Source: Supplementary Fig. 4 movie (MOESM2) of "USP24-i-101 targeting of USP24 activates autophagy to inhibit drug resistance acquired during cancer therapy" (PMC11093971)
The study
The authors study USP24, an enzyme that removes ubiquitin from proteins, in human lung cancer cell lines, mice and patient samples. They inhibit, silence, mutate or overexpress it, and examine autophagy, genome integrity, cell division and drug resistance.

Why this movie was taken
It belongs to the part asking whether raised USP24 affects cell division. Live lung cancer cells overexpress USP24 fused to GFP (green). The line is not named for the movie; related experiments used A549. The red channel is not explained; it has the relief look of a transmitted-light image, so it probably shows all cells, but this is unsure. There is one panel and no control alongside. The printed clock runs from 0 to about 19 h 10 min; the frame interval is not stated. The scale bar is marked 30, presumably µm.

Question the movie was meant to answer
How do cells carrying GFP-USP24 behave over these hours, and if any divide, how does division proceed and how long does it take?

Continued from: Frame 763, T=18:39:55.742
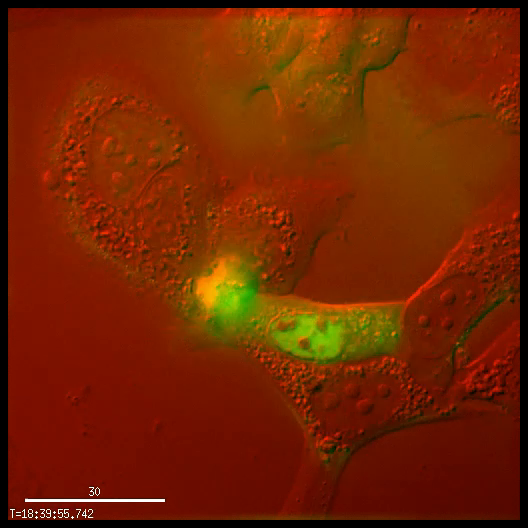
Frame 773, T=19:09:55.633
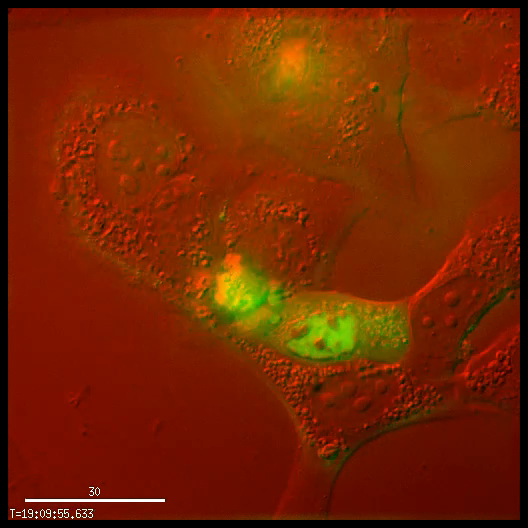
The collapsed GFP-filled daughter keeps breaking up without recovering, while the cells around it carry on. By 19 h it is a rounded, blurred dome about 13 µm across, and ten minutes later it is lobed again, with GFP-bearing bodies about 2 to 4 µm across beside its partner. Continued budding without respreading fits late apoptosis, although caspases are unlabelled.

The partner remains spread and in interphase, its GFP-rich nucleus shifting only about 2 µm, so at least one product outlives the abnormal division. Its chromosome content and long-term fate are unknown.

The large upper cell flattens between 18 h 40 min and 19 h, losing its lobed ridges and spreading toward the recently divided neighbour, which fits mitotic exit; its daughter number is still unclear. A blurred bright patch over it is probably the rounded mass, still stuck to that cell.

Overall, this lineage shows rounding for about 12 h, turbulent exit, unequal daughters and probable death of one. That is consistent with USP24 excess disturbing mitosis, but one cell without a GFP-only control cannot prove it.

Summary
USP24 removes ubiquitin from proteins, while mitotic exit requires the APC/C to ubiquitinate securin and cyclin B. Securin is a reported USP24 substrate, and GFP-USP24 raised the share of A549 cells in metaphase in earlier work (PMC5454318), so excess USP24 could plausibly delay division. The followed GFP-USP24 cell first crawled and repolarised in interphase for about 11 h 30 min, its nucleus excluding the fusion. By 11 h 40 min it had rounded and the nuclear void had gone, as expected of mitosis. It stayed a ball without furrowing until the first recording ended at 23 h 30 min and was still one at 10 min on the second clock, after a gap of unknown length: about 12 h in view. It then broke into lobes at 20 to 30 min, reshaped violently, and respread by 1 h 40 min. By 2 h a border separated two unequal GFP-filled bodies, which moved apart after 6 h. The elongated daughter collapsed between 16 h and 16 h 20 min and then kept budding, probably by apoptosis. Its partner remained spread in interphase to 19 h 10 min. Two GFP-poor neighbours divided normally.

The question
The movie answers this partly. It clearly shows that one GFP-USP24 cell remained motile, then stayed rounded for about 12 h before a turbulent division into at least two unequal products. The interphase frame at 10 h 39 min, the ball at the second 0 h and the separating daughters at 7 h show this sequence. Two GFP-poor neighbours took about 40 to 50 min and about 70 min from rounding to cleavage. Metaphase arrest, chromosome missegregation and the exact duration remain inferences, because chromosomes are unlabelled and the gap is unknown. One expressing lineage without a GFP-only control cannot establish that USP24 caused the delay; phototoxicity or overexpression stress could contribute.

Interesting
The fusion's location reversed: the mother nucleus held about half the cytoplasmic signal, but the surviving daughter's nucleus matched its cytoplasm by about 4 h 40 min and reached about 1.6 to 1.9 times it from 13 h 50 min. Import, cleavage releasing GFP fragments, altered nuclear retention or nuclear compaction could explain this. I am confident of the signal change, but not its cause. Immunoblotting, USP24 antibody staining, FRAP and a nuclear-envelope marker would test it.

The elongated daughter contained several round, GFP-excluding compartments instead of one large nucleus. The largest held a nucleolus-like body and filled with GFP between two frames at 6 h 10 to 6 h 20 min, as a rupturing micronucleus would; the cell collapsed about ten hours later. My confidence that these are micronuclei is moderate, and that rupture led to death is low. H2B, lamin and caspase reporters would test both.

The cell survived violent blebbing, so lobes and scattered fragments alone were not proof of death. Multipolar exit or slippage after spindle or cohesion failure is plausible, with low confidence. The granular mass near the daughters was probably present from the first frame and passed between cells, so it is likely debris rather than a third product. The large upper cell, with little GFP, also left mitosis in several lobes, apparently from a binucleate start, so irregular exits here are not clearly tied to high USP24. Centrosome, tubulin and H2B imaging, with cyclin B and securin reporters and catalytically dead USP24, would test the route.

